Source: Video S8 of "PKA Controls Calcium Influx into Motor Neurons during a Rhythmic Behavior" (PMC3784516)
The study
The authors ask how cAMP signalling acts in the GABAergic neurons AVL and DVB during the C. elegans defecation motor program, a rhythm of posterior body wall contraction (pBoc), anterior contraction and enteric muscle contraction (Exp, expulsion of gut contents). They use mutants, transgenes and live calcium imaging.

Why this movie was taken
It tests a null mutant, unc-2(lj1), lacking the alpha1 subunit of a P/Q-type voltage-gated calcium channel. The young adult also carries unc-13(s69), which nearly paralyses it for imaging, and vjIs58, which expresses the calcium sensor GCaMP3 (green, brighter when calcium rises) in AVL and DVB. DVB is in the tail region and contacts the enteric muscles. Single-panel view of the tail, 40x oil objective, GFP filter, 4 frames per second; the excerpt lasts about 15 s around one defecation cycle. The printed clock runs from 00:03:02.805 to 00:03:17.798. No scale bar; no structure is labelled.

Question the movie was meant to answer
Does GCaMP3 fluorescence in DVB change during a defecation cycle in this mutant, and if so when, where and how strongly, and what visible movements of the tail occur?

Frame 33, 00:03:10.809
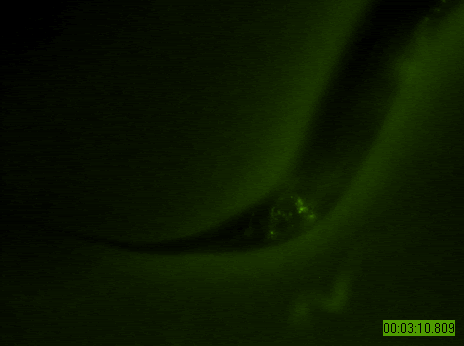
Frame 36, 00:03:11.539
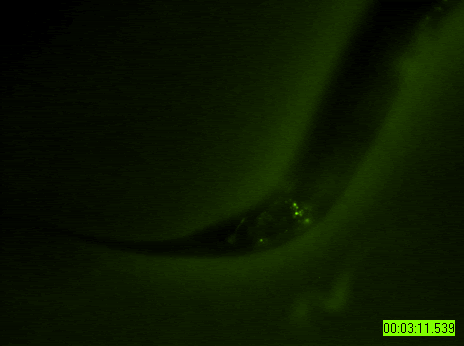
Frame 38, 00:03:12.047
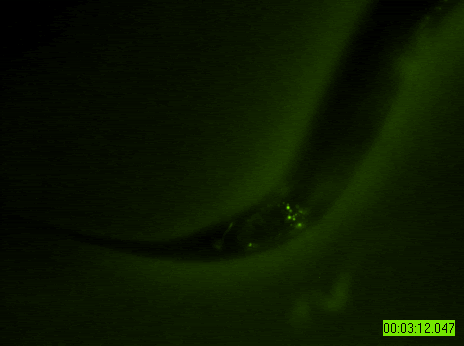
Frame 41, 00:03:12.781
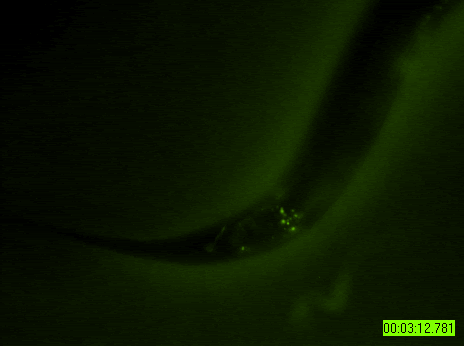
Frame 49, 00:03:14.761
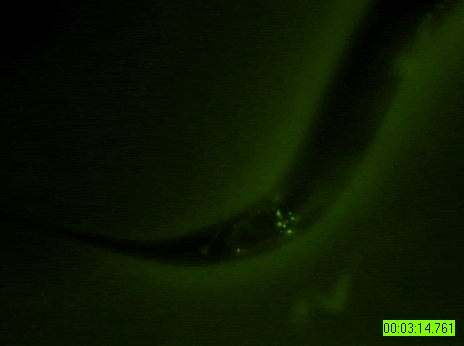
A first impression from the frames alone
A weak but clear calcium rise in DVB's process without UNC-2, with no visible expulsion. Seen: the process is barely visible before pBoc, brightens from about 00:03:11.1, stays near its peak to about 00:03:12.8 and fades over the next seconds. The gut granules are similarly sharp in the earlier resting tail, so focus alone does not explain it. No hindgut twitch or expulsion follows. Inference: another route, such as L-type channels, internal stores or input through gap junctions, can still raise calcium in DVB, but in this cycle too weakly to recruit the enteric muscles. One cycle cannot show how often this happens.

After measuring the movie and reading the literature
Weak DVB calcium pulse, no expulsion seen
In one cycle of a worm lacking one neuronal calcium channel, the tail neuron that normally triggers expulsion of gut contents still shows a calcium pulse, smaller than in a successful cycle of very probably the same worm, and no expulsion is seen; the paper already reports this.

DVB is the tail neuron whose calcium pulse normally triggers expulsion a few seconds after the posterior body contraction. The movie asks whether that pulse survives loss of UNC-2. One limit comes first: there is no calcium-insensitive marker, and only one incomplete unc-2 cycle was filmed.

In that one cycle the pulse is present and weak. A thin line measured along the process, anchored on the soma, reads 2.4 (SD 0.6) before contraction, passes four SDs at frame 35, peaks at 13.0 at frame 39 and falls to about 3.8 by the last ten frames. The stretch farther from the soma rises more. The soma does not rise, and a length-matched placebo line stays below 1.6.

Focus does not account for it. Granules are about equally sharp at frames 15, 38 and 60, yet the process reads 0.7, 10.3 and 3.5. Against this, the tail refocuses during frames 33-38, so the onset time is uncertain.

No expulsion is seen. Video S7, a successful cycle, very probably shows the same animal 112 s earlier, because the debris outside the worm matches almost exactly and each worm was recorded for 250 s. In S7 the tail jerks back 9 px and a dark bulge appears; in S8 neither happens. With brightness matched on the debris, the S8 rise is about 0.58 of that in S7 (computed).

Among five other movies, a rise is present in three: S7 and the egl-19;unc-2 movie S9 by measurement, wild type by eye, where my measurement failed. It is absent in aex-2 at rest (contraction frames not measurable) and in S10 by eye.

The observation is confirmed for this cycle. The interpretation is partly supported. Calcium can rise without UNC-2; its route is not visible. S9 shows that a rise can persist with egl-19 also impaired. AVL coupling is plausible from later work; internal stores are untested. Whether weak DVB calcium causes the failure is inferred: the paper also argues that UNC-2 or EGL-19 acts in enteric muscle.

Nothing here is new. The S8 caption states a weak spike without Exp, Figure 6B-D plots it (22 normal and 18 incomplete of 40 cycles), and the text proposes the threshold reading. A possibly broader failed transient, about 2.3 s against 1.5 s in one pair, is weak: the S7 value shifted on re-measurement and the published traces look alike in width.

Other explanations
1) Focus or relaxation brings the process into view: about 5%. For: onset coincides with refocusing and movement. Against: equal sharpness at frames 15 and 60 with a dim process; fading over frames 42-55 with little movement or focus change.
2) Expulsion occurred but was hidden: about 5%. Against: S7 in the same view shows jerk and bulge, S8 neither.
3) Expulsion fails because UNC-2 or EGL-19 is also needed in enteric muscle, or because AVL is impaired, DVB amplitude being a correlate: about 30-35%. For: PKA[CA];egl-19;unc-2 worms have restored DVB amplitude without expulsion, and the paper argues for muscle; AVL spikes are reduced in unc-2(lf). Against: amplitude differs between normal and incomplete cycles in unc-2 but not in unc-25.
4) Route of the remaining calcium: EGL-19 is supported by the double mutant, but S9 still shows a rise in egl-19;unc-2, so it is not the only route (n582 is reported as reduced function, from established knowledge, so some EGL-19 may remain). INX-1 coupling to AVL is plausible. Internal stores are untested.

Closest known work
PMC3784516 (source, opened in passages): same observation, same comparison, essentially same interpretation, with n, unc-25 control and egl-19 double mutant. Nothing of the main finding is left as new.
PMC9120479 (opened in passages): AVL action potentials in unc-2(lf) are smaller (peak -0.6 against 9.8 mV), relatively normal in egl-19, severely compromised in the double; AVL drives DVB through INX-1. Differs: AVL electrophysiology, not DVB calcium in unc-2; the passages read showed no DVB imaging in unc-2.

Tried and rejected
Automatic tracking of granule and soma was lost at pBoc; replaced by hand-keyed soma seeds refined to a local peak. First placebo line was shorter than the signal line; replaced by a length-matched parallel one. Whole-field frame difference as expulsion detector: not specific, S7 and S8 overlap. S1 (wild type) process measurement failed through lost tracking and its values are discarded. S2 was not measurable during contraction; its "blank" box in a check fell on bright tissue and is no control. Raw dF/F0 not compared with the paper's, since F0 is near zero. An initial S7 width of about 1 s was revised to about 1.5 s.

